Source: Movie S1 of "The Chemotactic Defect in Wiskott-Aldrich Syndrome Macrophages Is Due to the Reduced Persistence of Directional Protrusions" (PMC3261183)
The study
The authors ask what the actin regulator WASp, and its tyrosine phosphorylation, do when macrophages respond to the chemoattractant CSF-1. They compare mouse macrophage lines with normal, reduced or mutant WASp, and primary mouse macrophages with or without WASp.

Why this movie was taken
It is the control for the cell-line comparison. The cells are RAW/LR5 mouse monocyte/macrophages expressing a non-targeting short hairpin RNA (shControl), so WASp is not knocked down. They were serum-starved overnight. A micropipette filled with 10 nM CSF-1, under pressure so that it flows out, is brought near the cells; it is the tapered object seen at the right in the last frame. Single greyscale panel, apparently phase contrast (20x phase objective), with no fluorescent marker. According to the methods, images were taken every 5 s for 6 min, with about 1 min of baseline before the pipette was inserted. No clock or scale bar is visible in the frames supplied.

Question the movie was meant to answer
How do the outlines and positions of control cells behave before and after a local source of CSF-1 is introduced, where on the cells does any change occur, and how does it develop over time?

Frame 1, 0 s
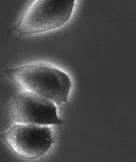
These RAW/LR5 macrophages are resting but ready to respond, with no CSF-1 pipette yet in view. From other work, CSF-1 binds a receptor tyrosine kinase on the macrophage surface (CSF-1R) and signals through PI3-kinase and the GTPases Rac and Cdc42. Active Cdc42 and phosphoinositides open autoinhibited WASp, which then drives Arp2/3 to nucleate branched actin; tyrosine phosphorylation can enhance this. Actin growing against the membrane pushes out thin protrusions, while adhesion and myosin contraction allow the body to follow. Overnight starvation should lower this signalling and leave more receptor at the surface, so a local source can be read as a direction. As WASp is not knocked down here, these cells set the normal response.

Four cells are in view, one cut off by the field edge and the lower three pressed together. Their bright phase halos indicate thick, steep margins, and I see no broad, thin lamellipodium spreading over the open substrate. They are not fully symmetrical: the upper two taper to thin processes, probably adhesive tails or retraction fibres, opposite blunter ends, and small points project near the contacts. This pre-existing shape could bias where protrusion starts. One frame cannot show whether the edges are still or quietly ruffling.

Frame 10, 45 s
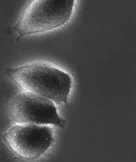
The macrophages hold their positions and contacts, but their actin cortex is not silent: the middle cell of the cluster remodels one corner before any CSF-1 pipette is in view. Its sharp point beside the lowest cell first blunts, then from about 30 s pushes out a small, thin knob that is still there at 45 s. This is probably local actin polymerisation, a small ruffle or filopodium-like protrusion, fed by residual Rac/Cdc42 activity that starvation lowers but does not abolish. Pressure-driven membrane bulging is an alternative, and phase contrast cannot show whether WASp takes part.

The lowest cell also carries fine points on its open margin, clearest in the first 25 s and mostly gone by 40 s, so quiet ruffling is not limited to corners. The cell above becomes slightly more angular along its free margin, while the cell bodies do not advance and no broad lamellipodium forms. Baseline activity is therefore weak and short-lived. Because both active sites face the side where the pipette will later appear, a CSF-1 response must exceed such spontaneous protrusion in size, breadth or persistence.

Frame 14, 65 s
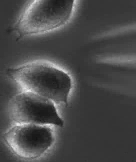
The macrophages are at the moment of switching from baseline to stimulus, and none has visibly answered yet. The CSF-1 pipette enters as a faint, out-of-focus shadow at 60 s and is plain at 65 s, its blur placing it above the cells' plane, with its tip nearest the blunt free end of the uppermost cell of the cluster. That margin, probably among the first to meet the ligand, keeps its steep, smooth outline. Outflow and diffusion could deliver CSF-1 within seconds, but in other work CSF-1-driven actin polymerisation first peaks at about 30 s [PMC3296313], so a still edge does not mean CSF-1R is silent.

Meanwhile, the middle cell's spontaneous knob lasts through 50-55 s, then by 60 s merges into a compact, pointed corner. That change is too close to the pipette's arrival to be a likely response to CSF-1. Its actin network probably disassembled or was pulled back, without recruiting neighbouring membrane. Unstimulated protrusion is therefore small and short-lived here. The tail prongs of the top cell look sharper, but a slight focus change could explain that.

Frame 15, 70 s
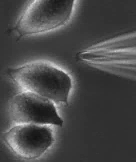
The macrophages should now be sensing a real gradient, but none has changed shape yet. The pipette tip has come into sharp focus, so it now sits close to the cells' plane, less than half a cell length from the blunt shoulder of the cluster's uppermost cell and somewhat farther from the top cell. Over such a distance CSF-1 would probably arrive within seconds. Other work puts CSF-1R affinity in the sub-nanomolar range, so even a diluted plume from a 10 nM source could occupy many receptors, most heavily on that shoulder.

Even so, the shoulder keeps its smooth, steep edge, and the middle cell's corner stays compact and pointed. The pipette's arrival has therefore not visibly pushed or detached the cells, which makes later movement easier to attribute to signalling. The cells are probably in the lag between receptor activation and enough actin assembly to move membrane. The crisper tail fibres and fine points on the lowest cell probably reflect a focus shift.

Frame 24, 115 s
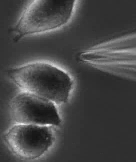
The macrophages are beginning to answer CSF-1, with small, local membrane activity rather than advance. The uppermost cluster cell, nearest the pipette, shows it first: the bright halo at one spot on its shoulder dims from about 90 s, while the margin just beyond keeps most of its brightness, so the steep edge is thinning locally. By 105-115 s that spot is finely notched and slightly angular, bulging a little toward the source. The first change comes about 30 s after the pipette appeared, in keeping with the first peak of actin polymerisation at 30 s reported for CSF-1 in other work [PMC3296313]. New actin at the membrane, probably small ruffles, is the likely cause. The lowest cell's free margin roughens at 75-90 s, but hardly beyond its own baseline points, so this is probably spontaneous.

From about 105 s one tail prong of the top cell thickens into a dark knob, on the end away from the source. It could be a small ruffle at an old adhesion, so early activity is not purely directional. The middle cell's pointed corner shortens and blunts; cortical contraction or loss of adhesion could pull it back. Cell bodies and contacts stay in place, and no broad lamellipodium has formed. The pipette's shifting focus suggests its height, and so perhaps the dose, varied.

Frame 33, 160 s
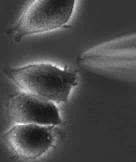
The macrophages now answer CSF-1 with directed protrusion, strongest where the source is nearest. On the uppermost cluster cell, the fine notches seen at 115 s persist and by about 130-140 s grow into phase-dark knobs. By 160 s these form a ragged cluster of ruffles and short fingers reaching toward the pipette, and the smooth bright halo is lost only there, so the steep margin has become thin and irregular. This exceeds the baseline knob in breadth and persistence, supporting a CSF-1 response. Local Rac and Cdc42 activity is probably driving branched actin there, with WASp a likely contributor.

The top cell extends one small finger from its pipette-facing corner from about 135-140 s, while the knob on its tail prong swells into a rounded lobe, so this cell is active at both ends. The lowest cell raises a faint veil on its free side from about 140 s and adds a spike by 155-160 s. The middle cell's flank merely rounds, perhaps because its neighbour shields it. Contacts hold and no body advances: protrusion precedes translocation.

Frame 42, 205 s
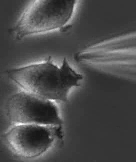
The uppermost cluster cell consolidates its scattered ruffles into one large protrusion facing the CSF-1 source. Between 160 and 180 s its knobs and fingers merge into a compact, phase-dark lobe, probably as neighbouring branched-actin patches join and thicken. From 190 s the lobe sprouts a spike, and by 200-205 s it is drawn into two strong points flanking the pipette tip. The edge between them is concave, perhaps membrane under tension between growing actin bundles or a folded ruffle; pressure from the outflow is another possibility.

Small spikes also appear farther back along the same margin from about 190 s, so activity spreads beyond the nearest shoulder. The lowest cell's faint veil condenses into a dark, ragged ruffle near the contact with the middle cell, and the top cell's finger widens into a lobe. Neither matches the nearest cell, consistent with a graded dose. Two rear sites are active as well: the knob on the top cell's tail prong opens into a ring by about 190 s and then shrinks, and the middle cell raises a thin veil along its rear edge from about 165-180 s. CSF-1 therefore may stimulate ruffling away from the source too, though spontaneous activity is not excluded. Contacts still hold, and the response remains protrusion without clear body translocation.

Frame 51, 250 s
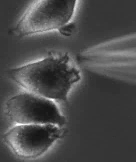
The uppermost cluster cell turns its compact protrusion into a broad, folding ruffle front and begins to carry its margin forward. From about 220 s its two points open into ribs and loops, new spikes fill the gap back along the margin, and by 250 s the ragged zone is continuous. The farthest tip, beside the pipette, has stopped advancing, probably because actin assembly there is balanced by folding and retrograde flow. The margin behind it, between the pipette and the top cell, does move: since about 190 s it has advanced by over a quarter of the cell's width, so the cell's front is broader and fuller. The loops may be ruffles curling into cups; in other work M-CSF-induced ruffles often form cups that close into macropinosomes [PMC4310286], but I see no vesicle clearly closing.

The top cell's lobe grows into a ribbed fan as the knob on its tail prong collapses by about 225 s, so its activity becomes concentrated on the pipette side. The lowest cell's ruffle curls, then spreads back over its edge. The middle cell's rear veil is strongest at about 225-245 s and then folds back, while a small bulge forms at its front corner by 250 s, so not all activity faces the source.

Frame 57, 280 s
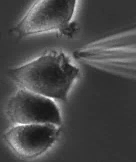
The macrophages now concentrate protrusion near the CSF-1 source: the two nearer cells keep remodelling while the two farther ones let their protrusions collapse. In the uppermost cluster cell, the open loop at the front fills in from 255 to 265 s, becomes a compact lobe by 270 s, then a pointed wedge. The ruffle probably folded down onto the cell and merged with its neighbours; cup closure is possible, but no vesicle is visible. Spikes farther back shrink to faint loops, yet the margin that bears them keeps its ground and has advanced by over a third of the cell's width since stimulation. The dark centre of the body has begun to follow, moving toward the source, so ruffling is being converted into net advance.

The top cell's ribbed fan breaks into fine spikes from 270 s, with new ones beside its base, so actin assembly there is probably still rising. The lowest cell's ruffle thins to spikes by 260-265 s and has mostly gone by 280 s, while the middle cell's front bulge is absorbed by about 270 s. Weaker or fluctuating ligand probably fails to sustain protrusion there, although normal ruffle turnover could also explain it.

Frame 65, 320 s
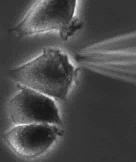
The nearest macrophage is now moving toward CSF-1 as its protrusions renew in cycles. In the uppermost cluster cell, the wedge nearest the pipette loses its point by about 295 s and breaks into folds lying over the cell's front. By 315-320 s a thin, looped veil rises just beyond that edge, along the flank facing away from the top cell, while spikes farther back merge into a ragged plateau. That plateau stands about half a cell width ahead of the original margin, and the dark centre and rear border have begun to follow, by much less. Continued Rac-driven branched actin probably outpaces retrograde flow and folding. The dark centre also shrinks and pales from about 280 s while the neighbour's does not, so this cell is probably flattening.

The top cell's fan divides into two thick arms that still reach outward at 320 s. The lowest cell builds a new loop from 285-295 s, then dark knobs, so its earlier collapse was a pause, favouring normal ruffle turnover over lasting loss of signal. As its neighbour draws forward, the middle cell extends a slender process along their shared border from about 285 s; active protrusion into the vacated space or a stretched retraction fibre could each explain it.

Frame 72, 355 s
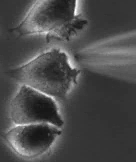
The macrophages keep their actin response going by moving it to new sites, and the top cell is now the most active. Its front arm pushes outward, and from about 340 s new curved spikes sprout well back along the margin facing the cluster. By 355 s the ruffled zone there is much broader, probably because more membrane has been recruited to Rac- and Arp2/3-driven assembly. Its pipette-side edge has also shifted slightly outward.

In the uppermost cluster cell, the looped veil condenses by 340-350 s into a spiky knot beside the pipette, while the ragged plateau loses its rear corner and narrows without giving up its ground. Since baseline this cell's front has advanced about half a cell width, its dark centre about a fifth and its rear border about an eighth, so protrusion leads but the body follows. Its centre stays pale and granular, consistent with flattening.

The middle cell fills the space left behind: its slender process is gone by about 330 s and its body rises there into a pointed corner. It also pushes out a thick, dark foot from about 340 s at the corner that made the baseline knob. The foot is larger than that knob, suggesting CSF-1 amplifies a pre-existing site, though its persistence is untested. The lowest cell's knobs shrink to a stub. WASp's contribution requires the knockdown comparison.

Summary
CSF-1 probably acts through CSF-1R, PI3-kinase, Rac and Cdc42 to build branched actin where receptors are most occupied; WASp is an expected but unseen contributor. Other work assigns ruffling mainly to Rac and WAVE2, and chemotactic steering to Cdc42 and WASp [PMC3296313]. Before the pipette entered at 60-65 s, the starved macrophages made only small, short-lived protrusions. The nearest cell, uppermost in the cluster, began to lose its smooth bright edge at one spot by about 90 s, was finely notched by 105-115 s, and carried ragged ruffles facing the source by 160 s. These merged into a lobe, spread into a front by 250 s, then folded and re-formed. From about 190 s that front advanced, and the body followed from about 250 s. By the end the front had gained about half a cell width, the dark centre about a fifth and the rear border about an eighth. The middle cell spread into the space left behind. The top cell extended a finger from about 140 s, which grew into a fan and by 355 s was the broadest active zone. The lowest cell protruded intermittently.

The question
The movie answers this well for protrusion and partly for position. Baseline outlines were nearly stable (0-60 s). After CSF-1, change appeared first on the nearest cell's source-facing shoulder, about 30 s after the pipette, as thinning, notches and then ruffles (90-160 s). It broadened along that margin (190-250 s) and was renewed through folding cycles (255-355 s) while the margin moved forward. The top cell responded later, on its pipette-facing corner. Not everything was directed: the top cell's tail prong swelled at about 105-200 s, and the middle cell raised a veil along its rear edge at about 165-250 s. The lowest cell's position hardly changed, and the middle cell moved mainly at its border with the advancing neighbour, so the advance is not stage drift. The roughly five minutes of stimulation, four cells and no buffer-filled pipette leave sustained chemotaxis, flow effects and WASp's role unresolved.

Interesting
First, the two strongest responders already had tails pointing away from the future source, yet the top cell's tail made its own transient knob before its front took over. CSF-1 may first stimulate ruffling widely and then be focused by existing polarity or the gradient. Confidence is moderate for the sequence, low for the cause. Placing the pipette at the tail side, and using a buffer pipette, would separate them.

Second, the middle cell's corner was pointed at baseline, blunted at 160 s, rounded by 280 s, and grew a foot by 355 s. A lasting adhesion or polarity site could favour renewed protrusion there. Confidence is low, with one cell; longer baselines with labelled paxillin and F-actin, repeated across cells, would test it.

Third, the nearest cell's ruffles looped and folded while its dark centre shrank and paled from about 280 s. The middle cell's centre did not pale, so flattening of the advancing cell is likelier than a focus change. Macropinocytosis is possible, since M-CSF ruffles often close into macropinosomes [PMC4310286], but no vesicle was seen. Fluorescent dextran would test uptake, and confocal stacks with a membrane label would measure cell height.

